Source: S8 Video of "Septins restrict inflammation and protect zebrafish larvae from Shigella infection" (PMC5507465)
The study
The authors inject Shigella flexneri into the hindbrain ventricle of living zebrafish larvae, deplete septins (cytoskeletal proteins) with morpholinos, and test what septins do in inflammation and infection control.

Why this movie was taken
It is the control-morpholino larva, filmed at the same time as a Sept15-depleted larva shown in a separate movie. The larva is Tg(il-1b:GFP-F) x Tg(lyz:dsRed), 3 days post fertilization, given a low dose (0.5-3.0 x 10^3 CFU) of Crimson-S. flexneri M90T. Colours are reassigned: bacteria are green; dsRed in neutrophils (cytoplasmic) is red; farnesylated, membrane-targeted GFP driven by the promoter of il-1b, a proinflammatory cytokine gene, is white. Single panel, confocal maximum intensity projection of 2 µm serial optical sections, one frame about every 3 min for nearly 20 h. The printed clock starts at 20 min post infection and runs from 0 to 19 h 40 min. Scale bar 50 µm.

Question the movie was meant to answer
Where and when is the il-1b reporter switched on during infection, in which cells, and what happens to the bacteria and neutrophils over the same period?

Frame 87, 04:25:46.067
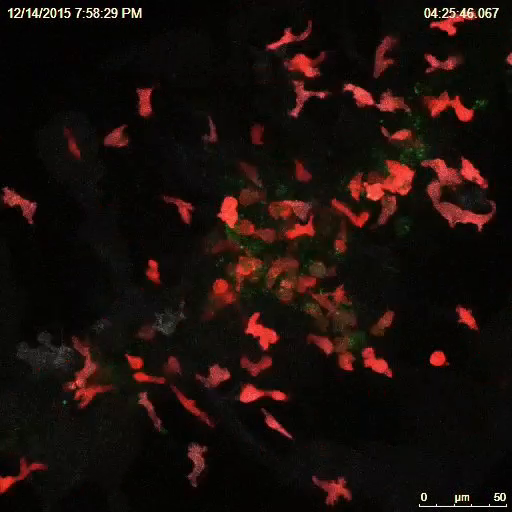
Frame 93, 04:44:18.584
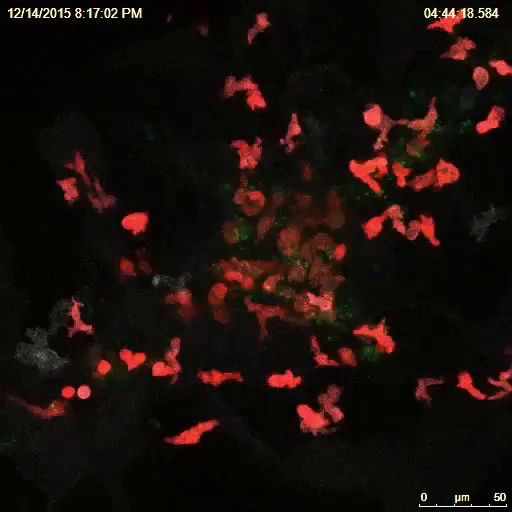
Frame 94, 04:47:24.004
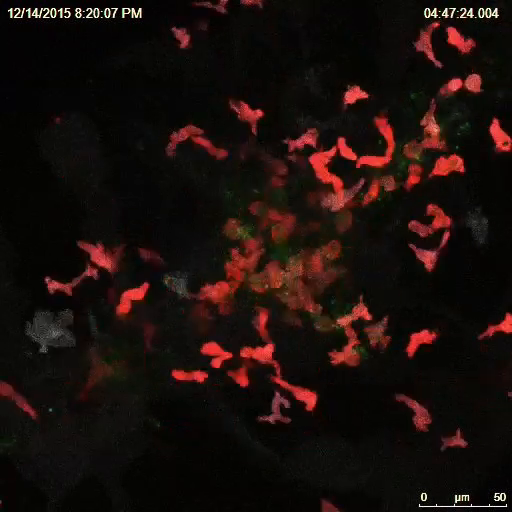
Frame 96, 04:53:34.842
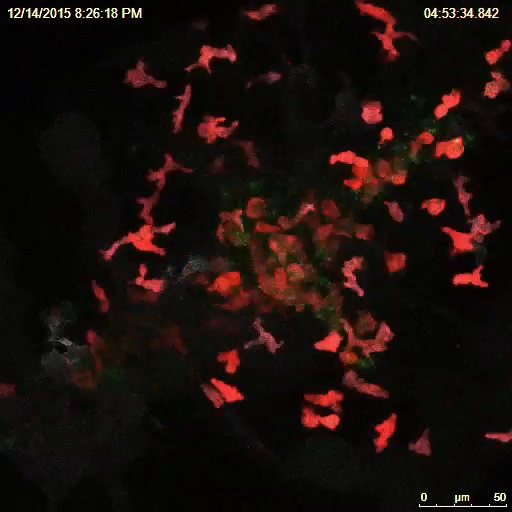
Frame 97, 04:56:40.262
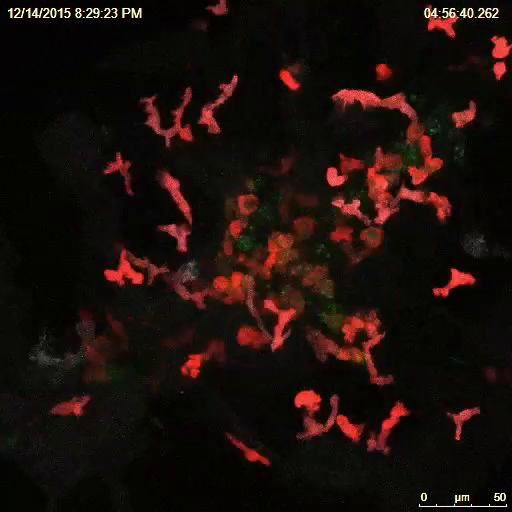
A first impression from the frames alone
Bacterial load and il-1b reporter seem to fall in different dsRed-negative cells. Frames: the bright lobed, veiled or branched il-1b cells show no obvious Crimson. The roughly 10-20 µm grainy Crimson bodies without dsRed (clear near frames 131-145 and 295-383) show no clear membrane reporter. If the Crimson bodies are phagocytes, the heavily loaded cells are not the ones reporting il-1b. Known: Shigella can kill macrophages and suppress host transcription through effectors, and bystander cells can respond to diffusible signals. Inference: loaded cells could be silenced or dead while uninfected bystanders induce il-1b. Alternatively the bodies are extracellular aggregates or neutrophil remnants.

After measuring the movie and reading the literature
Bacteria-filled bodies lack the inflammation reporter
In one infected fish larva, cell-sized clumps of bacteria showed no detectable inflammation reporter (0 of 289 late detections), but the glowing cells held neither more nor less bacteria than the places where they stood, so the movie gives no evidence that infected cells are silenced.

What cannot be tested comes first: this movie has no death dye, no macrophage marker and only projected planes, so it cannot show whether bacteria-filled bodies are living cells. The claim that load and reporter fall in different cells also failed a location control.

After Shigella is injected into the hindbrain ventricle, cell-sized bodies full of bacteria appear among the neutrophils, while branched il-1b-reporter cells without neutrophil label move around the margins and sometimes the core. The first reader suggested that loaded cells are silenced or dead while bystanders report.

One half of the observation is firm in this larva. In the last third of the movie, 0 of 289 detections of Crimson bodies had reporter more than 8 grey levels above surroundings after leak correction, and about 2 of 69 did earlier; reporter cells stood about 19 above. A faint or rim-only signal could be missed, and without leak correction 16.7% of 969 Crimson objects held some bright blue pixels.

The other half is weaker. Most reporter cells showed no Crimson above their surroundings, but 9% of 141 did, and one track by the core may be loaded. A heavy load would have been seen: a pasted spot was recovered in 97% of 94. However, 44% of these cells were far from any bacteria, and 37% touched them. Compared with the same place at other times, where bacteria were present, 17 of 37 detections lay above and 20 below. So the cells do not exclude bacteria. The Sept15-depleted larva agrees: 53% of 487 above, and a reporter cell visibly overlaps a Crimson body.

What the bodies are is inferred. They sit against neutrophils, and Crimson interiors appear inside neutrophil rims. The authors call such bodies in sister movies dying infected macrophages engulfed by neutrophils, and their 2013 paper shows that fate. In the depleted larva some are probably neutrophil remnants. Dead or dying cells would not be expected to switch on a reporter hours later. I put this at about 60%. Silencing by bacterial effectors remains possible at about 10%; nothing measured favours it over death. An apparent version of the rule within neutrophils was already present before reporter onset and is rejected.

Fig 4A shows the separate channels, but the passages read do not say whether il-1b cells hold bacteria. Precedents are il1b-reporting leukocytes beside E. coli they cannot reach and bystander IL-8 in Shigella-infected cultures. What is left as new is one count, in one larva.

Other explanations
(a) Live loaded macrophages silenced by Shigella effectors while uninfected bystanders report (first reader). For: bodies lack reporter (0 of 289); bystander-restricted IL-8 is known in Shigella-infected epithelial cultures. Against: bodies are not shown to be alive; reporter cells are not depleted of Crimson relative to location (17 of 37 above null in S8, 53% of 487 in S9). The needed tests (death dye, mpeg1 marker, type III secretion mutant) cannot be run here. About 10%.
(b) Neutrophil remnants that have lost dsRed. For: in S9 Crimson bodies accumulate and persist as dsRed cells disappear (by eye). Against in S8: a large neutrophil cluster persists to the end. About 15% as the main source in S8, more likely in S9.
(c) Extracellular aggregates. For: the earliest Crimson is aggregated. Against: round, cell-sized, persistent bodies, some inside dsRed rims. About 10%.
(d) Display or detection artefact. Against for heavy loads: pasted spot recovered in 97% of 94. Not excluded for a few bacteria per cell or a faint rim of reporter. About 5% for the whole pattern.

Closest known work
Nearest: PMC3764221 (opened): same laboratory and infection in zebrafish; infected macrophages fill with Shigella, round up, lose label, die and are scavenged by neutrophils. This would account for the bodies; the passages read have no per-cell il-1b reporter.
PMC4073276 (opened): same Tg(il1b:GFP-F) line; after notochord E. coli infection, macrophages, neutrophils and keratinocytes around bacteria that leukocytes largely cannot reach express the reporter. Differs: E. coli, sealed site, no bacteria-filled phagocytes.
PMC5336308 (opened): S. flexneri in cultured epithelial cells; IL-8 largely restricted to uninfected neighbours. Differs: cell type, cytokine, in vitro.
PMC13463700 (abstract only): M. tuberculosis-infected macrophages reprogram bystanders through IL-1b.
PMC5507465: source paper, opened.
Left as new: only the count that Crimson bodies lack detectable il-1b reporter in one control larva (0 of 289 late detections), which dead cells would predict.

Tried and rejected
A first segmentation returned no output and was rerun on every fourth frame. Raw in-minus-ring Crimson in S9 looked like enrichment in early frames (36% of 1205 above 3); the strongest hits are very bright Crimson, where leak into blue can create false reporter objects, so I moved to leak-corrected segmentation with a location null. In dsRed+ neutrophils, Crimson-high pixels had lower blue than Crimson-low pixels in every bin, which looked like the first reader's rule in neutrophils. Rejected: the same gap exists at frames 10-50 and 50-70, mostly or wholly before reporter onset, and G-B is mechanically coupled to blue. This leaves neutrophils untested. The S9 reporter cell over a Crimson body at frames 343-383 was not counted as uptake, because the body seems to stay in place while the cell moves over it.

